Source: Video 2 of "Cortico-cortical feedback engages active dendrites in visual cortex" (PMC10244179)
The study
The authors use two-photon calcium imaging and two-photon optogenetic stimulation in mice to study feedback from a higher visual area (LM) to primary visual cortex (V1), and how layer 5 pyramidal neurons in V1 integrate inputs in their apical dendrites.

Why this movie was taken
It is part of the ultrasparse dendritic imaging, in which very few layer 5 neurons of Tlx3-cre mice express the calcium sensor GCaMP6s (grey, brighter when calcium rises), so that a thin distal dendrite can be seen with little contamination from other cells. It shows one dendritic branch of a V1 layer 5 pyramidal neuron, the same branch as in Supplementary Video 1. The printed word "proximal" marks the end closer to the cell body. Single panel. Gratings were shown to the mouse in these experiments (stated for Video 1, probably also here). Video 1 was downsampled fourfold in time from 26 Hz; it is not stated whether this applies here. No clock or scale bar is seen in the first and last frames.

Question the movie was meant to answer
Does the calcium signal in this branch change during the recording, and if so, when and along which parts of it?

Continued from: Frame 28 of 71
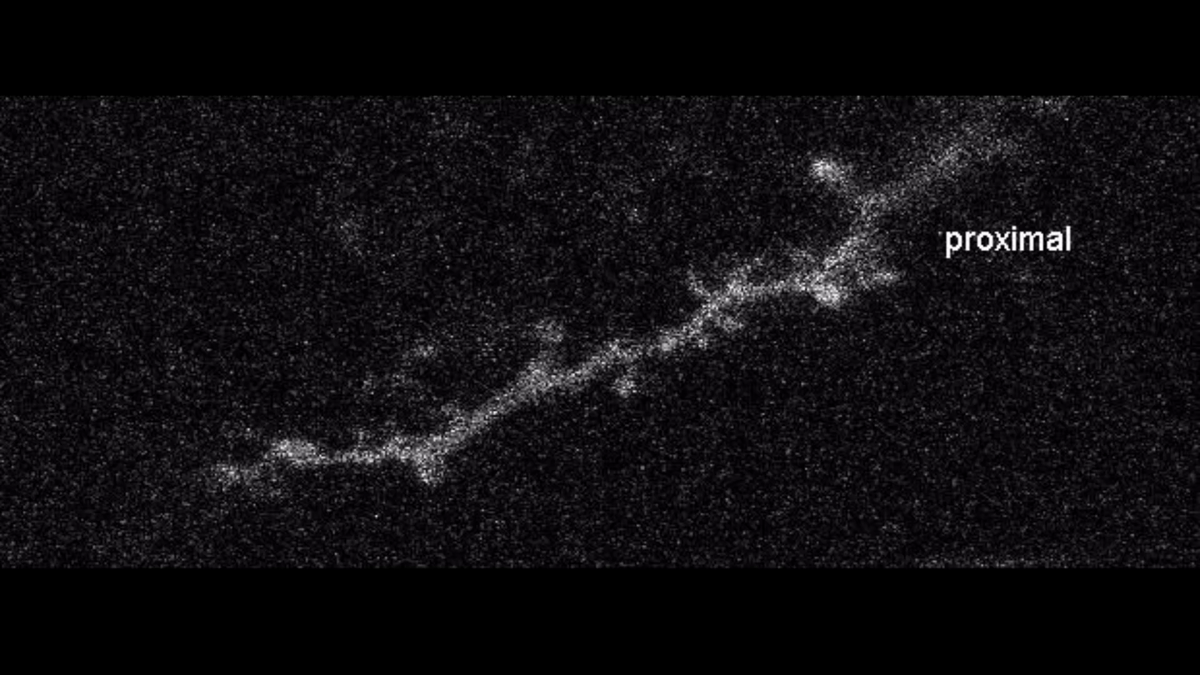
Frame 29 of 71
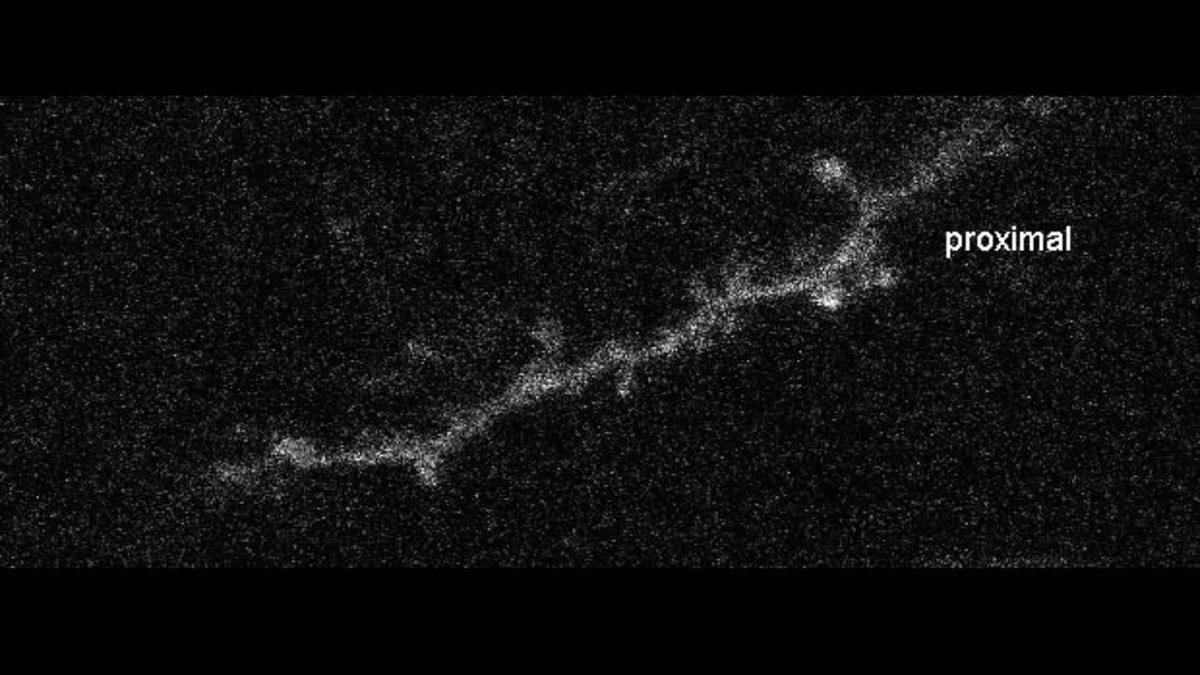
The dendrite continues to clear calcium, with no new event. GCaMP6s over the branch is about 8% lower than one frame before and roughly 30% below its peak, still well above the faint state of frame 20. The fall is clear at the bend, now near half its peak, and modest in the mid-shaft and at the proximal turn. Pumps and exchangers, with the sensor's slow unbinding, fit this smooth decline.

The spines differ from the shaft mainly in outline. The thin protrusions between the mid-shaft and the proximal turn blur into a haze, the head at the turn looks compact again, and the spine below the mid-shaft shows its neck while its head dims. The head at the turn loses signal slightly rather than gaining it, so repeated synaptic input is not needed. A faint separate process also reappears, so movement in depth is the likelier cause of the changing shapes.

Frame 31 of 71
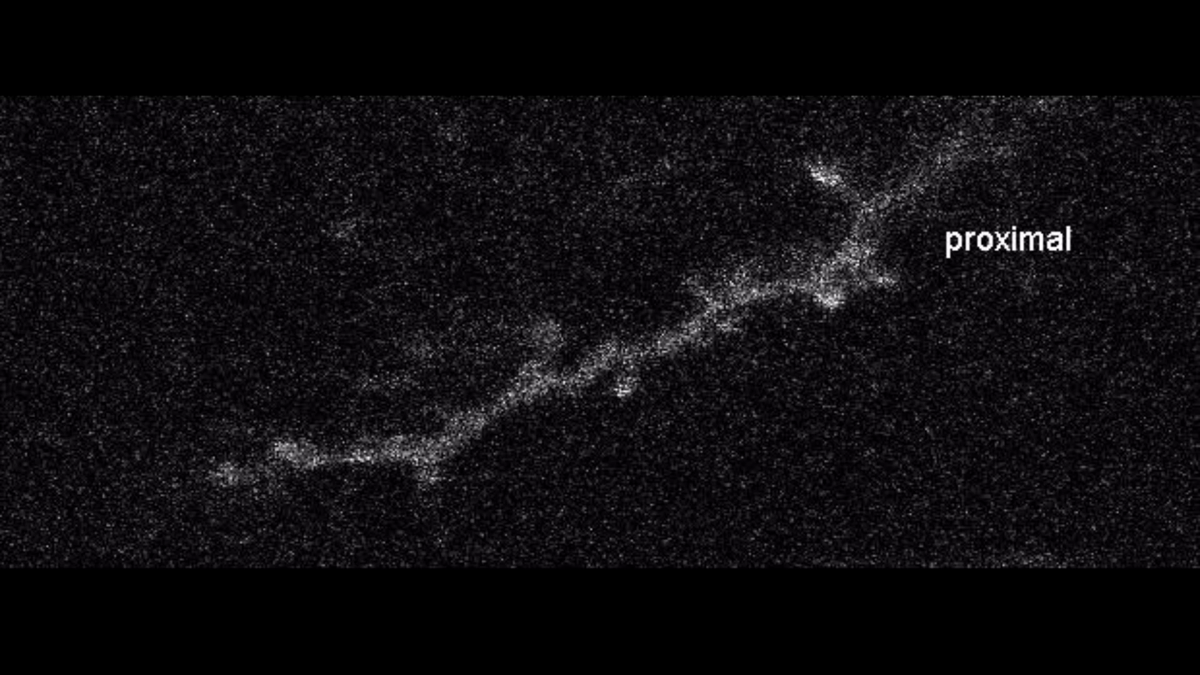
The dendrite is clearing calcium, with no new branch-wide event, and about half of the rise is now gone. From frame 29 to 31 GCaMP6s weakens along the mid-shaft, the bend, the proximal turn and the distal swelling, but stays well above the faint state of frame 20. Closed voltage-gated channels, with pumps and exchangers at work, would produce such a fall. If fourfold downsampling applies, half of the signal has gone in about one second, a plausible pace for GCaMP6s. The proximal shaft narrows and sharpens in frame 30, then broadens and dims in frame 31, so movement in depth still adds to its changes.

The decline is uneven: the bend has lost almost 60% of its peak and the proximal turn less than 40%. Faster clearance or an earlier end of calcium entry distally could explain this, but so could a slow drift in focus that favours the proximal end.

Some spine heads now stand out against the weakening shaft. The head at the turn stays bright, and the long proximal protrusion's head becomes narrower. Thin necks could let heads keep calcium longer, but changing focus fits at least as well.

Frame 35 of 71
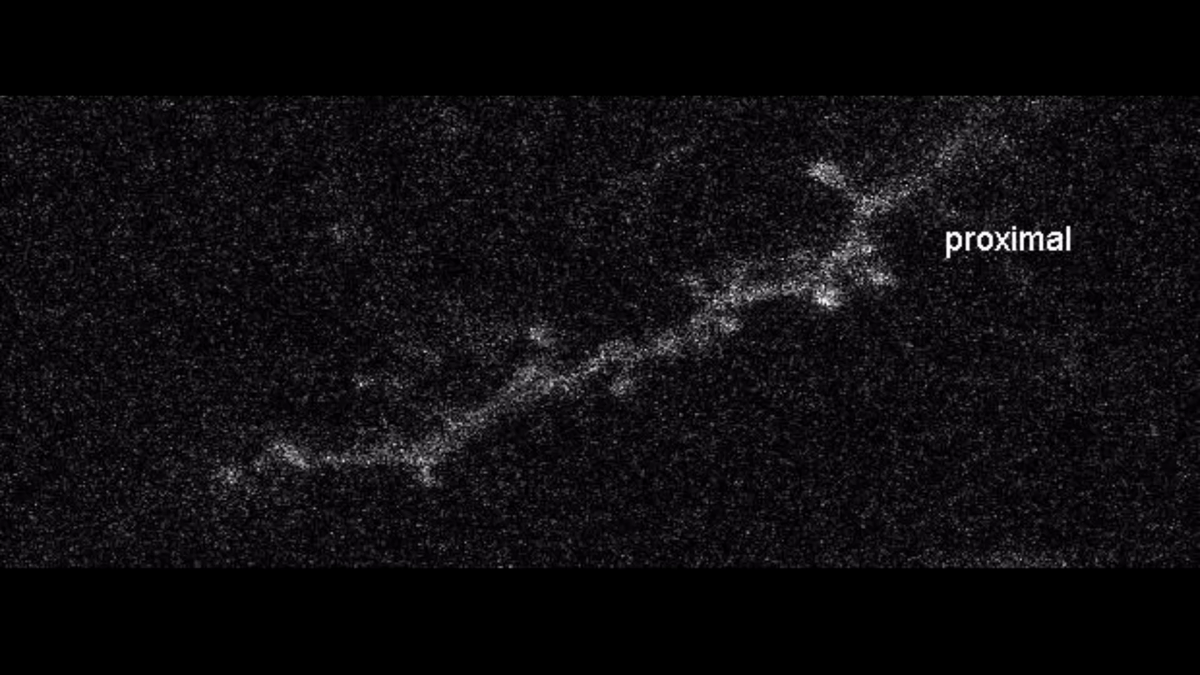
The dendrite continues to clear calcium along most of its visible length. GCaMP6s holds from frame 31 to 32, when the shaft and several spines sharpen, then falls modestly to frame 35 in the distal swelling, the mid-shaft and the proximal turn. The bend, already low, flickers without a further net fall. The shaft is still narrow and continuous in frame 35, so blur alone does not explain the decline. Pumps and exchangers lowering calcium, with slow unbinding from the sensor, fit it well. If fourfold downsampling applies, about two seconds have passed since frame 22, a plausible span for GCaMP6s decay. A separate faint process becomes clearer in frames 34 and 35, so depth is still changing.

The heads at the turn and on the long protrusion stay brighter than the shaft. The long protrusion's head has lost little since the peak, while the mid-shaft has lost about half. They may retain calcium or simply be larger or better focused; neither shows a sustained rise that would indicate new synaptic input.

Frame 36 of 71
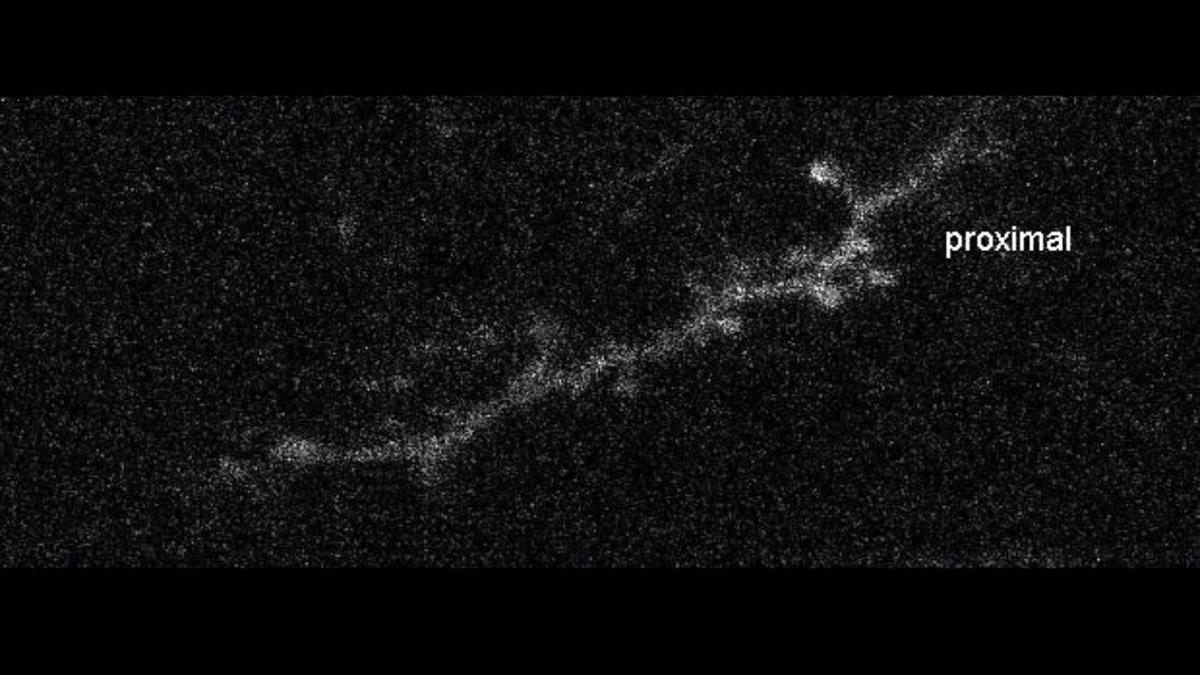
The dendrite shows no new calcium event here that movement in depth would not explain, and overall its signal is unchanged. GCaMP6s dips slightly at the bend and stays level in the mid-shaft, while the shaft at the proximal turn brightens by about a quarter. A second spike invading from the soma side could do this, but the proximal shaft beyond the turn does not gain and the distal branch does not follow.

The spine heads change in opposite directions. The long proximal protrusion's head becomes rounder and brighter, with a thin, faint neck curving to the shaft, and heads just distal to the turn brighten too, while the head at the turn loses its bright core and merges with the shaft beside it. Glutamate opening NMDA receptors could raise calcium in one head alone. However, the distal tip and the spots beside the distal shaft blur at the same time, so the tilted branch has probably shifted in depth, bringing its proximal end into better focus. A brightening of that head lasting several frames would make synaptic input more likely.

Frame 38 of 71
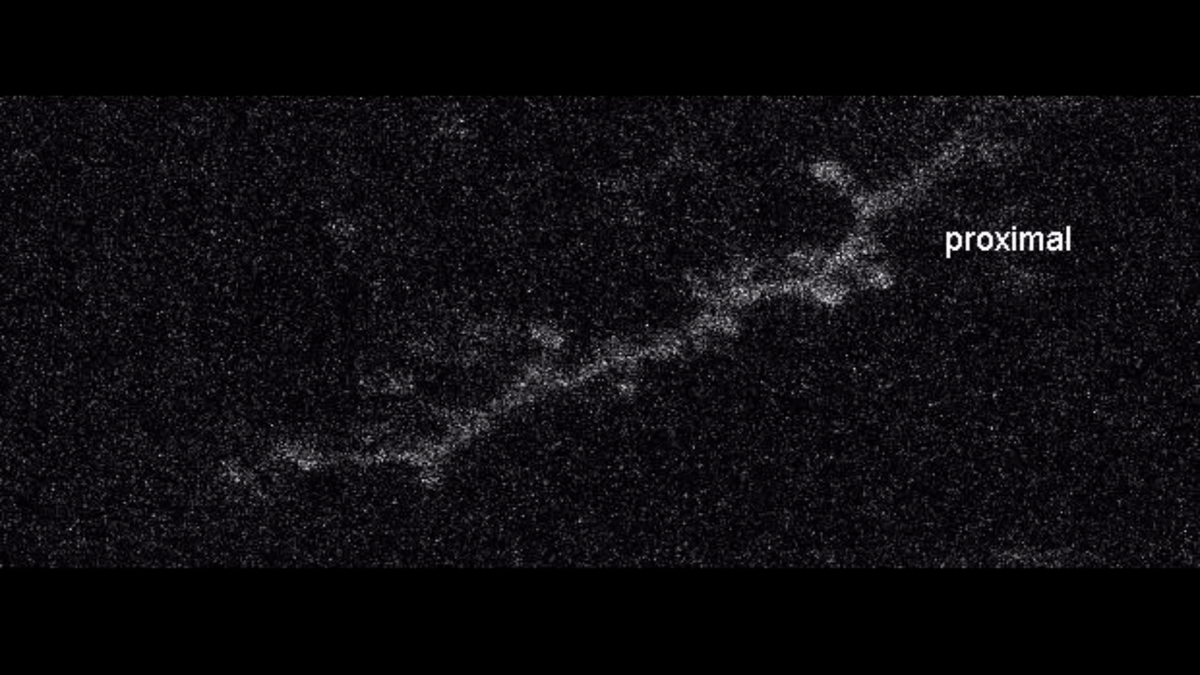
The dendrite shows no new branch-wide calcium event; clearance continues, and GCaMP6s over the branch falls by about an eighth by frame 38. The drop is largest at the distal swelling and the proximal turn, while the bend and mid-shaft hold. The proximal shaft thins and sharpens in frame 37, then broadens and dims in frame 38, so a change in depth accounts for part of it.

The long proximal protrusion's head does not hold its frame 36 brightness: it softens in frame 37 and dims further in frame 38, while its neck becomes broader and joins the shaft more clearly. This weakens the case for synaptic calcium entry there, since a tilted spine moving through focus would exchange head for neck in this way. Another head, below the shaft between the mid-shaft and the proximal turn, brightens over frames 35 to 37 and then loses almost half its signal in one frame. Its rise could include NMDA receptor opening, but so abrupt a fall is too fast for GCaMP6s decay and again looks more like movement.

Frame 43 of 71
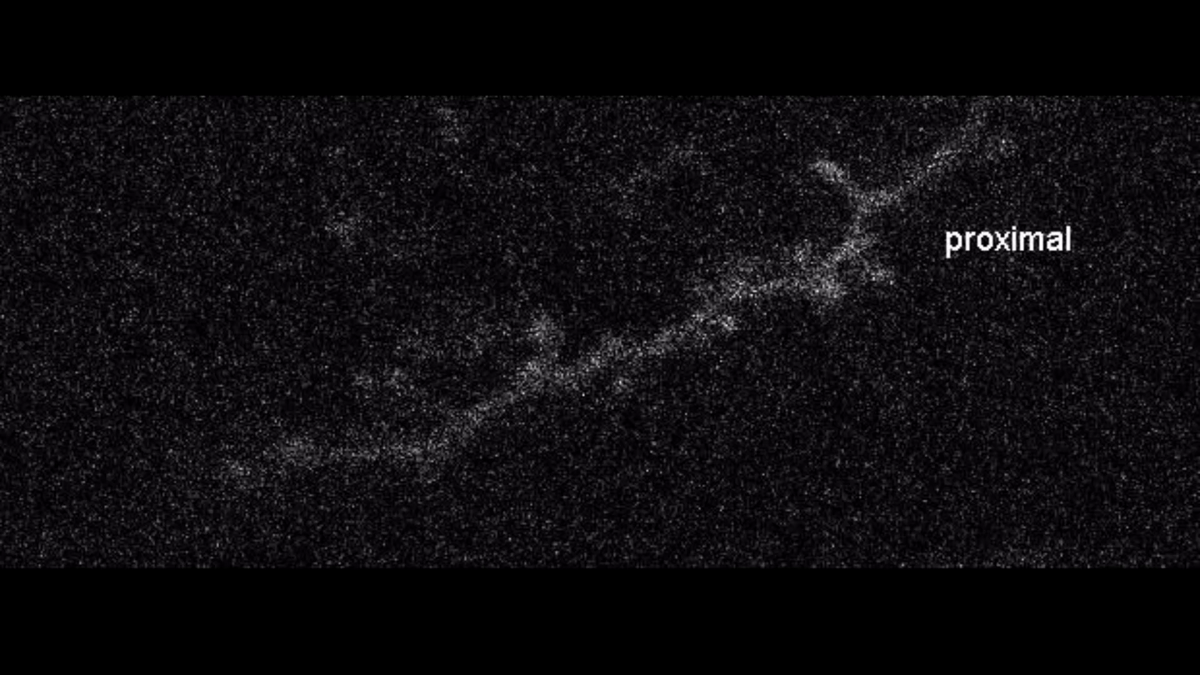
The dendrite is still clearing calcium, with no new branch-wide event. By frame 43 GCaMP6s is about 15% dimmer than in frame 38, including the distal swelling and tip, the mid-shaft and the head at the proximal turn. The proximal shaft beyond the turn is thinner and sharper at the same time, yet no brighter. Better focus there should have raised its signal, so falling calcium, driven by pumps and exchangers, fits that part well. The distal end sharpens in frame 42 and blurs again in frame 43, so its drop is partly movement in depth. The bend is now near its early level while the proximal turn keeps almost half its peak, so the distal part of this branch appears to settle first, unless slow focus drift favours the proximal end.

The long protrusion's head is round and compact in frames 39 and 40, then lengthens into its neck. The head below the shaft, between the mid-shaft and the proximal turn, stands apart in frames 41 to 43 without growing brighter. Neither shows the sustained rise expected of new NMDA receptor input.

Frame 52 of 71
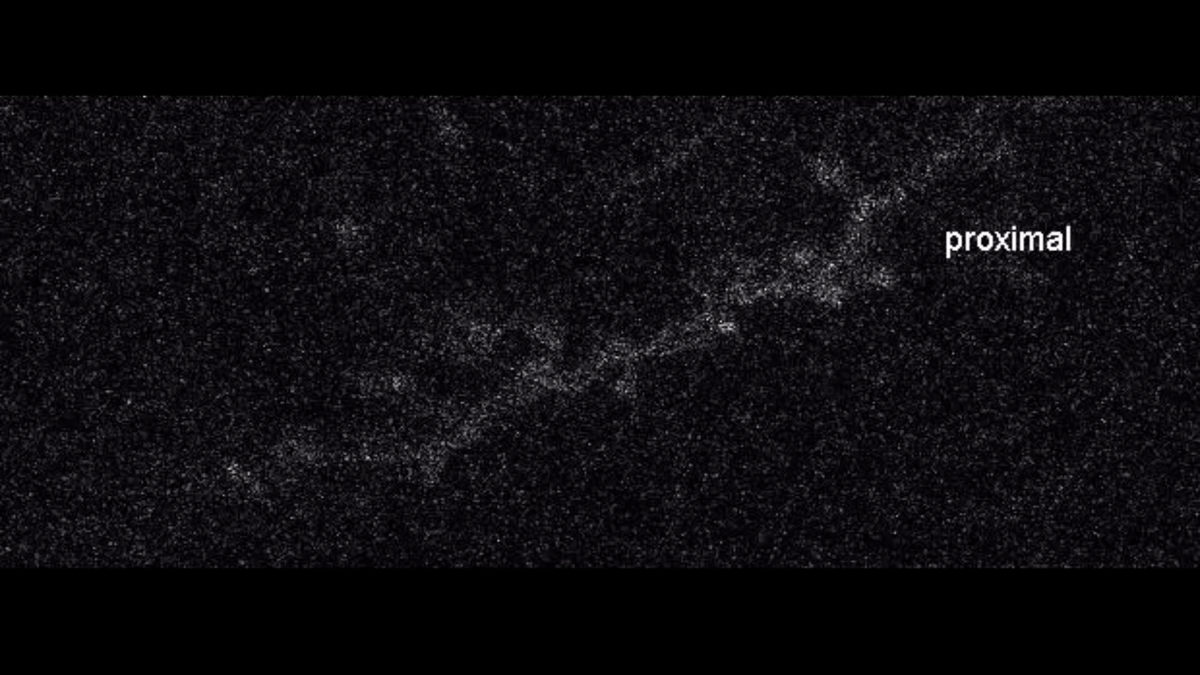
The dendrite is close to its resting level, with no new branch-wide event. GCaMP6s brightens slightly around the proximal turn in frames 46 to 48 but does not keep rising, and the distal branch does not follow, so a second spike is not supported. By frame 51 the proximal shaft and turn are dimmer than in frame 43 while the shaft is still fairly narrow, which favours calcium falling through pumps and exchangers. Frame 52 adds little: the shaft blurs in places and patches beside the distal branch and a separate process become clearer, pointing to movement in depth.

Two spine heads between the mid-shaft and the proximal turn, one above and one below the shaft, stand out increasingly because they hold most of their signal from frame 46 while the turn shaft fades. They may retain calcium behind thin necks or receive continued synaptic input through NMDA receptors. Their brightness also jumps from frame to frame, so focus remains an equal explanation.

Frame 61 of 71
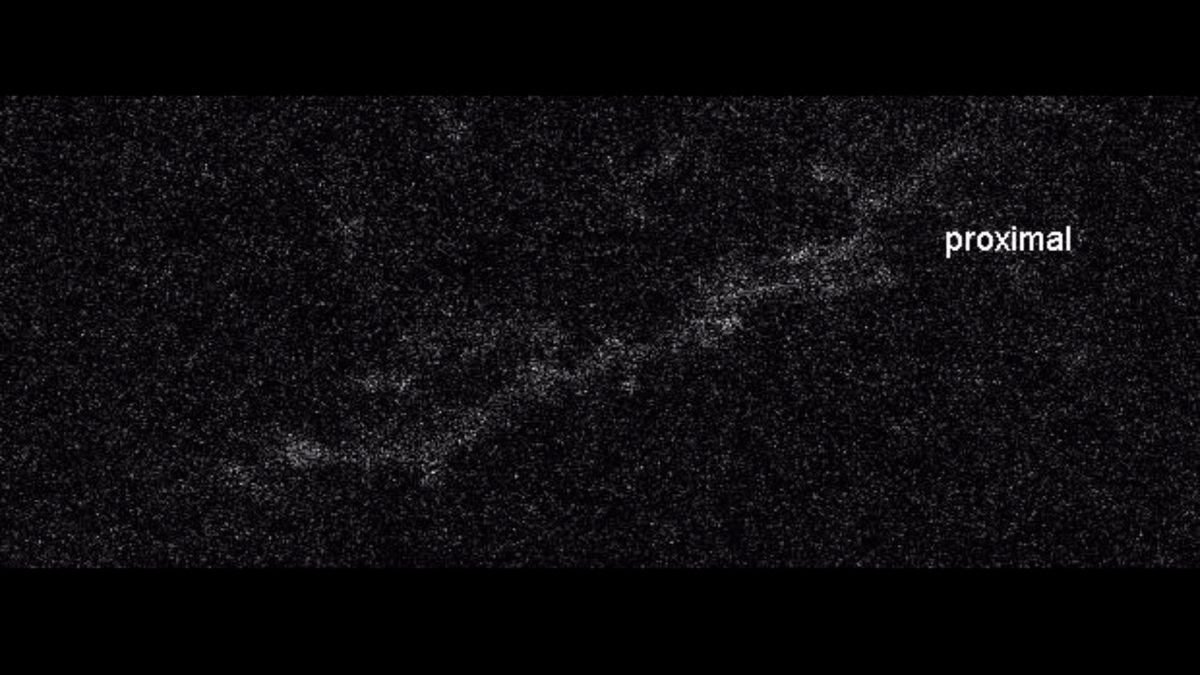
The dendrite is near its resting calcium level, with no new branch-wide event. GCaMP6s along the whole branch stays close to its frame 52 value through frame 61, only slightly above the first frames. The proximal shaft and turn look sharper in frames 53 to 57 without regaining real brightness, then dim a little and blur in frames 58 and 59. The remaining decline is small, and clearance by pumps and exchangers and movement in depth could each account for it.

The distal swelling stands out more in frames 60 and 61, at somewhat over one and a half times its frame 58 level, while the neighbouring shaft does not rise. Local synaptic input opening NMDA receptors could raise calcium there, but a tilted branch shifting in depth explains it at least as well. The two heads beside the shaft just distal to the turn also remain brighter than that shaft in frames 60 and 61. The lower one dims in frame 58 and returns, so its signal is not a smooth decay, and neither new input nor focus can be excluded.

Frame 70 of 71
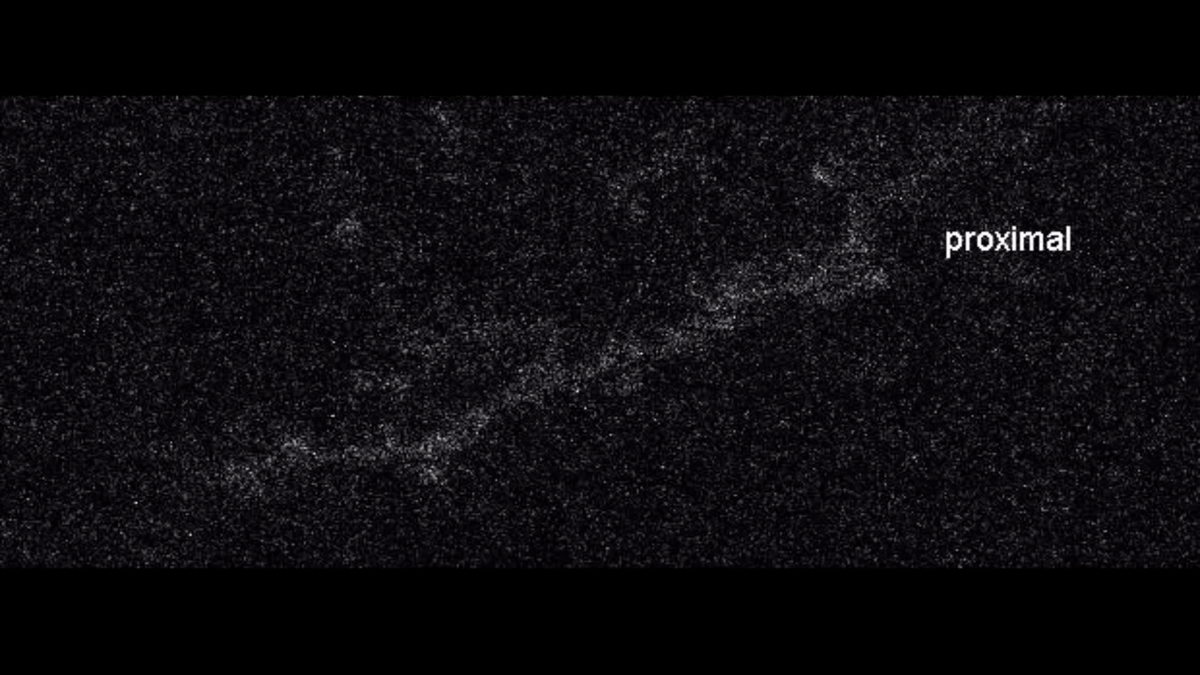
The dendrite is at or close to its resting calcium level, with no second branch-wide event by frame 70. GCaMP6s stays low along most of the branch. The proximal shaft blurs in frames 64 and 65 and partly returns by 69 without exceeding its earlier level, so movement in depth explains this better than renewed calcium entry followed by clearance. The bend is a small exception: it brightens by about half over frames 66 to 70. Local synaptic input there is possible, but the change is within reach of a focus shift.

The distal swelling, which stood out in frame 61, is already level with its neighbouring shaft by frame 63, which weakens the case for sustained NMDA receptor input there. The two heads just distal to the turn have also faded toward the shaft. The long proximal protrusion's head becomes compact and bright in frame 70, but one frame cannot show synaptic calcium entry.

Across the recording, the dominant event is the roughly fourfold rise along the whole visible branch in frames 21 to 24, followed by slow decline. It appeared first at the bend and distal swelling, but whether a dendritic or backpropagating spike drove it remains unresolved.

